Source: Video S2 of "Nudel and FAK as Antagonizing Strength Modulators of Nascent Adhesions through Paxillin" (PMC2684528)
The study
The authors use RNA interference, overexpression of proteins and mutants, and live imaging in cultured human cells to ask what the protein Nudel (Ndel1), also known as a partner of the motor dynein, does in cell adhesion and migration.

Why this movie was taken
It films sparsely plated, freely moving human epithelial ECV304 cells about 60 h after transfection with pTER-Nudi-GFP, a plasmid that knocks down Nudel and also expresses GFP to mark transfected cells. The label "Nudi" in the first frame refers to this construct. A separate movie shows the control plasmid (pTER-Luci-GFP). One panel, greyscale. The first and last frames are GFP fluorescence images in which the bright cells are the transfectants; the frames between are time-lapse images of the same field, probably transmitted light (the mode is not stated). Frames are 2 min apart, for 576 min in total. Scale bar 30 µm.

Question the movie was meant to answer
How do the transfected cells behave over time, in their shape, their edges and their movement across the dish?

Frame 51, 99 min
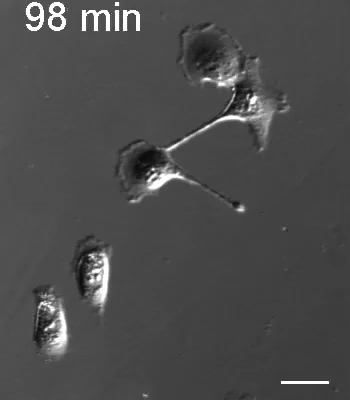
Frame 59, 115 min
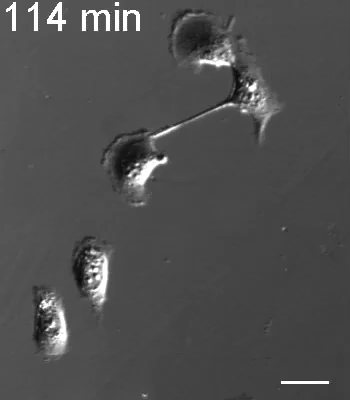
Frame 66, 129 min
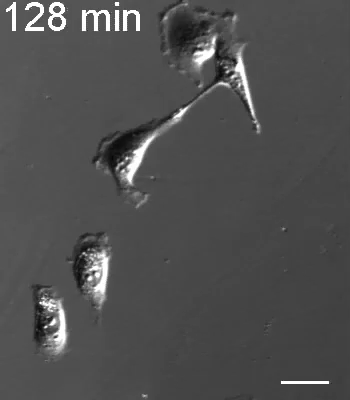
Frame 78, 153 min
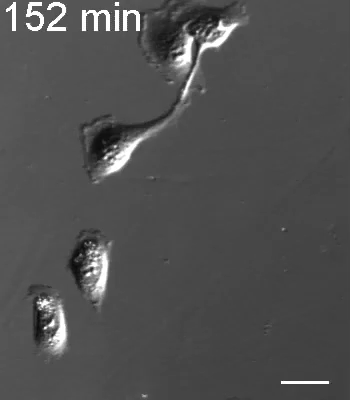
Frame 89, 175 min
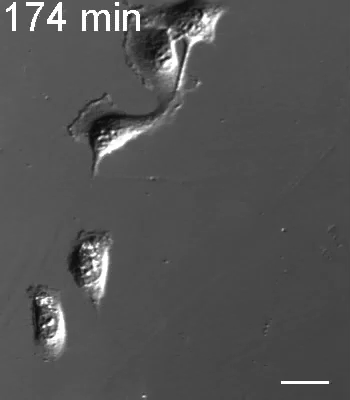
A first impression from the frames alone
Granules gather into a cap ahead of the nucleus in both knockdown candidates. Seen: early on, granules lie through much of each compact GFP-marked body. Over hours the brightest granules concentrate on the front side of the nucleus, and few remain at the rear. This happens in both cells, including the one that barely moves, so it is not simply a result of travel. In the GFP-negative cells granules stay with the body behind a clear lamella. Known: dynein carries many organelles toward the centrosome, and losing it often scatters them toward microtubule plus ends. Inference: reduced Nudel might bias organelles outward, but along a front-polarised microtubule array, giving a one-sided cap rather than uniform scattering. A front-facing centrosome with normal clustering would look similar.

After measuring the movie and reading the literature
Granule cap precedes nucleus, then enters a protrusion
In two of two cells marked for Nudel knockdown, bright granules already sit in front of the nucleus at the start, as they briefly do in an unmarked cell, and in one of the two the cluster later moves away from the nucleus into a narrow protrusion.

What could not be tested comes first: nothing labels the granules, centrosome or microtubules, and there is no matched rescue movie or set of slow, compact controls. Whether Nudel loss causes this pattern is therefore open.

Two GFP-marked cells, taken to lack Nudel, stay compact for 9.6 hours. In 2 of 2, bright granules lie on the front side of the nucleus. The first reader thought they gathered there over hours. Following each nucleus by its nucleoli shows the cap already in place within the first minutes in both cells, and the bright dots in mid-body are largely nucleoli. Still, the pattern does sharpen: the front share of spot signal rises from 0.52 to 0.72 in the upper cell and from 0.61 to 0.71 in the lower, and two cruder counts rise too. Focus changes, including a sudden refocus at frames 173-174, confound part of this.

One change is larger, and occurs in 1 of 2 cells. From about frame 200 the upper cell's cluster moves from 12.1 to 22.0 um ahead of the nuclear centre, and the zone just ahead of the nucleus empties, its share falling from 0.76 to 0.09. A clear protrusion is there first and granules then fill it. The lower cell shows no outward shift (14.4 to 12.8 um).

The controls are mixed. One untransfected S5 cell begins with a forward granule band and a bias like the upper cell's (0.65 versus 0.63 of top spots ahead), but it is looser and gone by about frame 32. One control-plasmid cell in S1 has granules mostly behind at first and never a stable cap. In S4, 0 of 2 knockdown cells with active Rac1 show a compact or detached cap, though granules often lie toward the free end (by eye). A forward band thus occurs without knockdown; a longer-lasting one in knockdown cells is not excluded.

The most likely reading, by inference, is ordinary clustering beside the nucleus on the front side, held because these cells do not turn. The late event could be passive entry into a protrusion or motor-driven transport; single granules were not tracked.

In the text and figures examined (Figs 1, S1-S3) the paper does not treat granules; Figs 2-7 and S4-S8 were not opened. It is the only paper opened. Abstracts describe dynein-dependent clustering and kinesin-driven spreading of lysosomes. Low interest without labels and many matched cells.

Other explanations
1. Nudel loss weakens dynein and biases granules outward or holds the cap longer (the reader's inference): about 20%. For: upper cap leaves the nucleus (12.1 to 22.0 um); persistent cap in 2 of 2 knockdown candidates versus none persistent in the S5 and S1 cells. Against: no outward shift in the lower cell; 0 of 2 S4 knockdown cells show a compact or detached cap (by eye). 
2. Engulfed debris or a stressed, vacuolated transfectant: about 10%. For: a similar rosette in S6. Against: both S2 cells carry theirs from the first frame. 
3. Focus/DIC artefact: explains brightening at frames 173-174 and perhaps part of the front-share rise, not the position; under 5% alone. 
4. Early impression inflated by nucleoli: seen. 
For the late upper-cell event only, a separate question: passive entry with cytoplasm into an existing protrusion about 50%, motor-driven transport about 35%, other 15%. The clear protrusion comes first, but flow and single-granule tracks were not measured.

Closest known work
Opened: only PMC2684528 (source). Same movie; reports reduced protrusion and migration, not granule position. Left as new against it: a description of the cap in 2 cells and its detachment in 1. 
Abstracts only, not opened: PMC8938451 and PMC8938454, dynein-dynactin adaptors RUFY3/4 concentrate endolysosomes beside the nucleus or drive them inward, different perturbation; PMC3240744, Arl8/SKIP/kinesin-1 needed for lysosomes to spread away from the microtubule-organising centre; PMC7593626, migrating cells orient Golgi and centrosome to the front; PMC9041303, review of Nde1/Ndel1 in dynein transport; PMC4976208, LIS1-NudE/L RNAi alters dynein force on lipid droplets. They differ in cells, organelles or perturbation. Absence of this exact result was not established.

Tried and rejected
LoG counts in a cell mask: mask leaks and flank edges are counted, so its areas, densities and edge values are not used; its overall asymmetry was weak (0.50-0.66 ahead). Isotropic-spot polarity (a check crashed): contaminated by flank texture, and shows a smaller late upper-cell shift (3.5 to 7.8 um mean forward) than a check. Lower-cell front edge in a check saturates early and is not used. S4 was judged by eye. S2 GFP-negative cells were not measured, so the reader's statement about them was not tested.

